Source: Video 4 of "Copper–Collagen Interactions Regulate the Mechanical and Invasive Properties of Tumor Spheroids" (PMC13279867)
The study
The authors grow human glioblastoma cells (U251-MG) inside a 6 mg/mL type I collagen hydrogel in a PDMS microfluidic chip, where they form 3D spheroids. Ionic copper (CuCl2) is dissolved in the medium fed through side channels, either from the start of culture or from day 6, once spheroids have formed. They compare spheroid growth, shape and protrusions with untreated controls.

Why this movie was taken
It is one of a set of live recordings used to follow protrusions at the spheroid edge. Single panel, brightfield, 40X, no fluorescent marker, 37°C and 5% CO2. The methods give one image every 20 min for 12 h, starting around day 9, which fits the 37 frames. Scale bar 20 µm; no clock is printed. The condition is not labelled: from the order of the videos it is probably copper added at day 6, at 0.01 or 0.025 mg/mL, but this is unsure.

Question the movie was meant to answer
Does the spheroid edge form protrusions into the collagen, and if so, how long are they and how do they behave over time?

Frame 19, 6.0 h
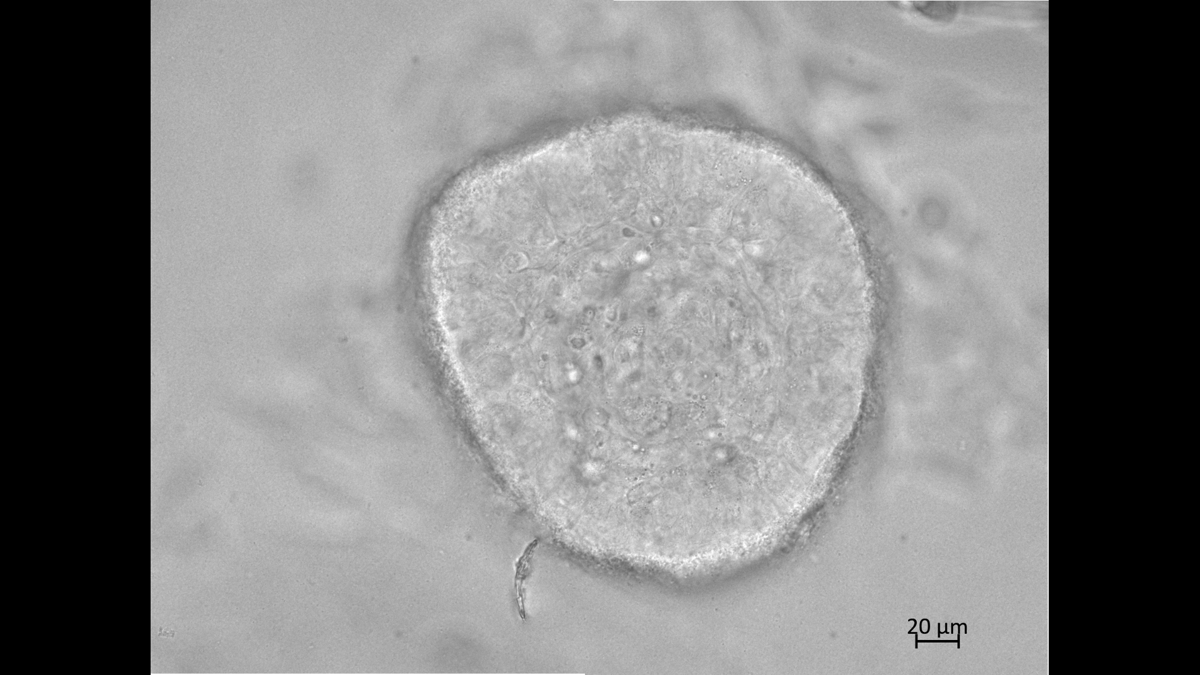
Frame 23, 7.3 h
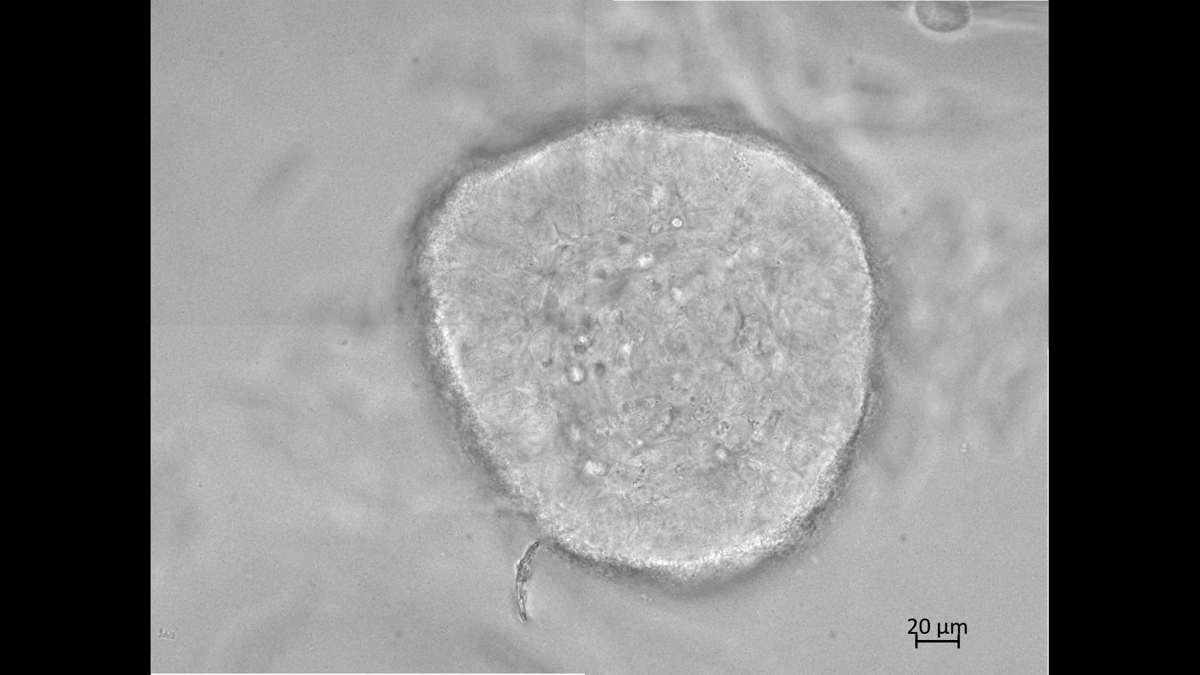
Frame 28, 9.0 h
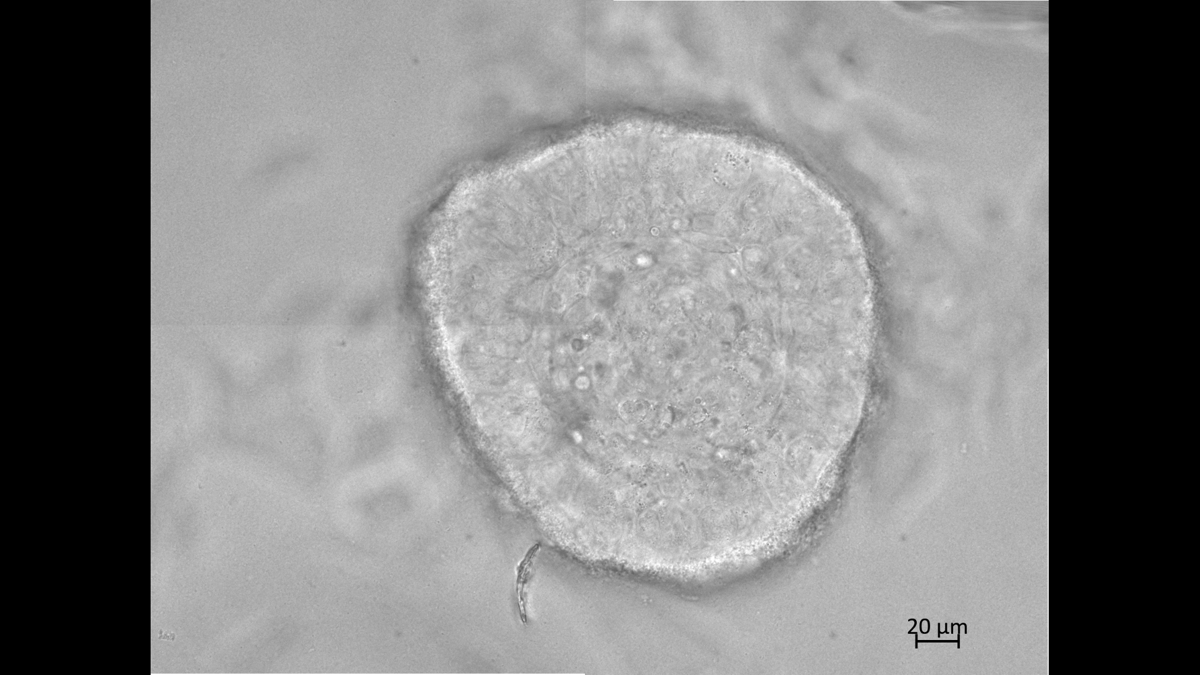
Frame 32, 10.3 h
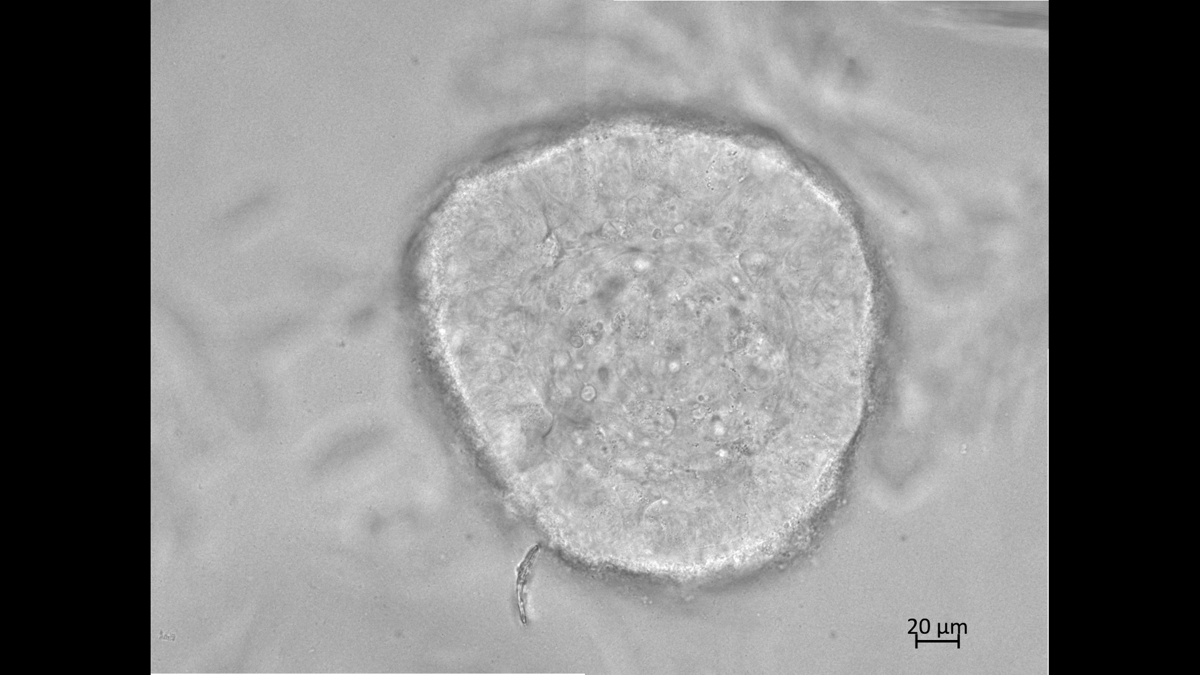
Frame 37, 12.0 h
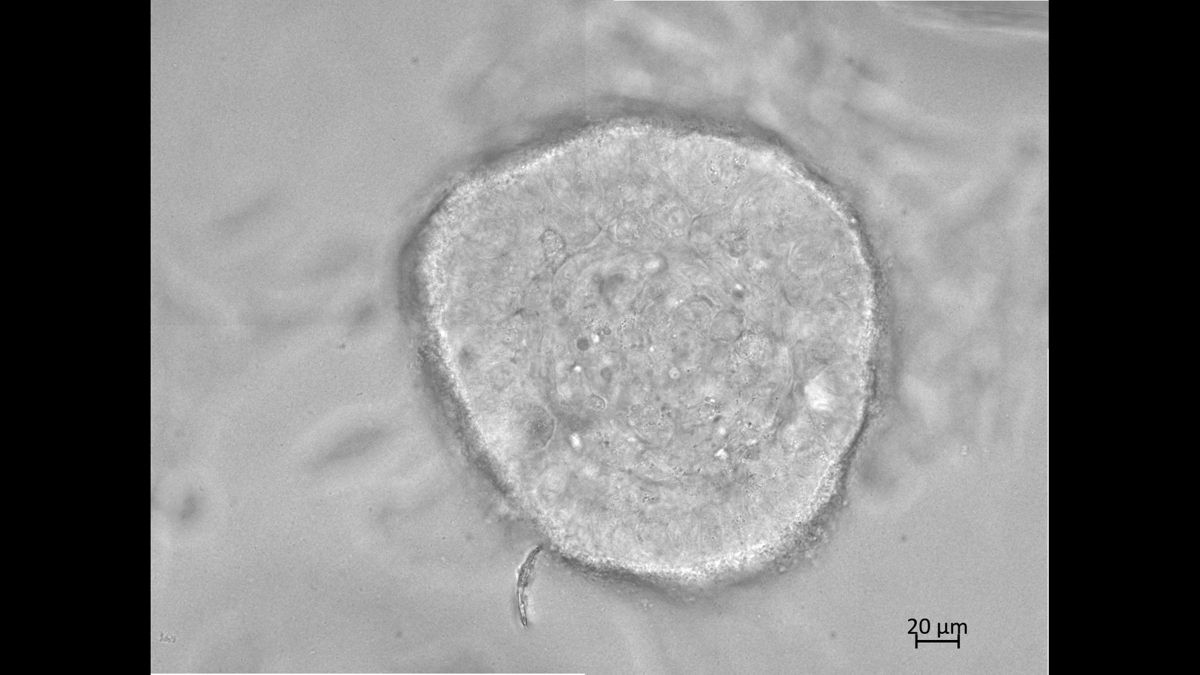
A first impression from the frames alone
One ringed vacuole-like body travels while the bodies on either side stay still. Seen: a bright body that becomes a ring at about 9 h moves roughly 10-12 µm toward the lower margin between 7.7 and 10.7 h. The dark body above it and the bright body below it keep their places to within a few micrometres. Its distance from the dark body roughly doubles, from about 13 to about 25 µm. A ring in line with this path is present at 12.0 h, but its identity is less sure. Differential motion of one body between two static ones is stronger evidence for internal rearrangement than the general shifts in the notes, and neither sample drift nor uniform focus change explains it. It coincides with the dark patch and crease forming next to it. Inference: a cell is sliding past its neighbours in a mass whose outline hardly changes, or a vacuole or engulfed body is being carried inside one large cell.

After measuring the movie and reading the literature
A small round body moves through a spheroid
In one ball of brain-tumour cells, one 7-8 µm round body moved steadily for about 12 µm in three hours while three nearby bodies moved 1-4 µm. It may be a vacuole, an engulfed or dying fragment, or part of a cell, and label-free images cannot say which.

This is one moving body in one spheroid, found in 1 of 5 movies. The tests that would say what it is need labels and z-stacks and cannot be run here.

The movement is real. The body can be followed in every frame from 7.7 to 10.7 h as it sharpens from a bright blob to a disc to a ring holding granules. It moves about 12 µm nearly straight, at roughly 4 µm/h. Its steps are always smaller than its own width, so a swap between two bodies is very unlikely before frame 34. Later its outline opens, template matches weaken, and the further travel to 17 µm is less sure.

Its surroundings move far less. The lower bright body shifts about 1 µm, a second dark body about 2 µm, the external spindle under 1 µm. The upper dark body moves 3-4 µm, mostly away, so 'still' is too strong for it. Their separation doubles, from 13 to 27.5 µm. Patches on the ring moved strongly while the median of 87 patches did not, and an untargeted tracker ranked it first among 1,553 overlapping tracks. A stricter version put it only level with another, uninspected track, so I do not claim it is the only mover. Drift and uniform refocusing do not explain the motion. The body does change depth, so the path is a projection.

What it is remains untested. Its small size, granules and unmoved surroundings favour a vacuole, engulfed body or apoptotic fragment carried in or between cells (about 50%). A sliding cell is the main rival (about 35%): the speed suits one, and a thin line trails from the ring in frames 31-33. The dark patch ahead deepens during the run but began darkening hours earlier, so no causal link is shown. A probably identical body had earlier drifted about 6 µm the opposite way, against a one-way journey.

None of four other movies showed a comparable body, but only three of their top hits were inspected and few tracks survived in some, so this says nothing firm about copper. The paper uses these movies for protrusions and does not follow interior bodies. Figure 4c suggests this spheroid had 0.025 mg/mL from day 6, unproven. Cell motion inside spheroids is already described with labelled nuclei (PMC8564056), and large vacuoles in U251 are known (PMC3118192). This is a clean single example of a known kind of event.

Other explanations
1. Whole cell sliding past neighbours (about 35%). For: plausible speed and persistence; a thin line trails from the ring toward its origin in frames 31-33. Against: no cell-sized patch moves with it, though overlap in brightfield could hide one. Untested without labels.

2. Local squeeze or deformation linked to the dark patch and crease (about 10%). For: the patch ahead deepens from about -18 to -34 grey levels over frames 24-31, and the crease region falls from about -4 to -23 over frames 31-34. Against: the patch darkens from about frame 14, before the run; nearby texture and the lower body do not flow along. Coincidence in time only.

3. Apparent motion from focus or oblique illumination (about 3%). For: the body changes from blob to ring, and its local sharpness rises to 8.2 at frame 33, so it does change depth. Against: 12 µm exceeds its diameter; interior sharpness is nearly flat (4.1-4.4); the upper dark body also changes appearance yet moves under 4 µm.

4. Different bodies entering and leaving focus (about 2% for frames 24-33; higher, not quantified, after 34). Against: continuous appearance and small steps.

5. Stage drift: excluded, spindle 0.9 µm.

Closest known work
Nearest: PMC8564056 (opened in passages). Nuclear tracking in MCF-10A spheroids over 8 h shows caged small motions in the late-stage core and larger motions with local rearrangement at the periphery. Same: cells move and rearrange inside a matrix-embedded spheroid. Differs: labelled nuclei, epithelial cells, many tracks, no vacuole and no copper. Left as new: only one unlabelled body in one U251 spheroid.

PMC9818602 (opened in passages): glioblastoma monolayers (LN229, U138) are migratory and unjammed. Differs: 2D motion, no U251 in the passages read.

PMC3118192 (opened in passages): large macropinosome vacuoles form and fuse in U251 under a vacuole-inducing compound. Differs: monolayer, other agent, no reported 12 µm single-body run in the passages read.

PMC10480197 (abstract only): vacuoles in GBM paraptosis. PMC11665421 (abstract only): EMT and unjamming in collagen spheroids. Searches for entosis or cell-in-cell in U251 found no direct match.

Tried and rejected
Stage drift was rejected with the spindle track. Body swapping was rejected for frames 24-33 by montages. Pure focus change was rejected by the size of the shift and flat interior sharpness. The kymograph line misses the body before about frame 25 and was used only as support. The first cross-movie tracker used a wrong scale for other1, so its displacements there are discarded; its main-movie result, in which the ring barely leads, is kept and reported. Radial-symmetry positions for the dark body jumped in several frames, so hand-adjusted positions were preferred. A causal link to the dark patch or crease was not supported. Copper against control was not tested: one event, unlabelled condition.

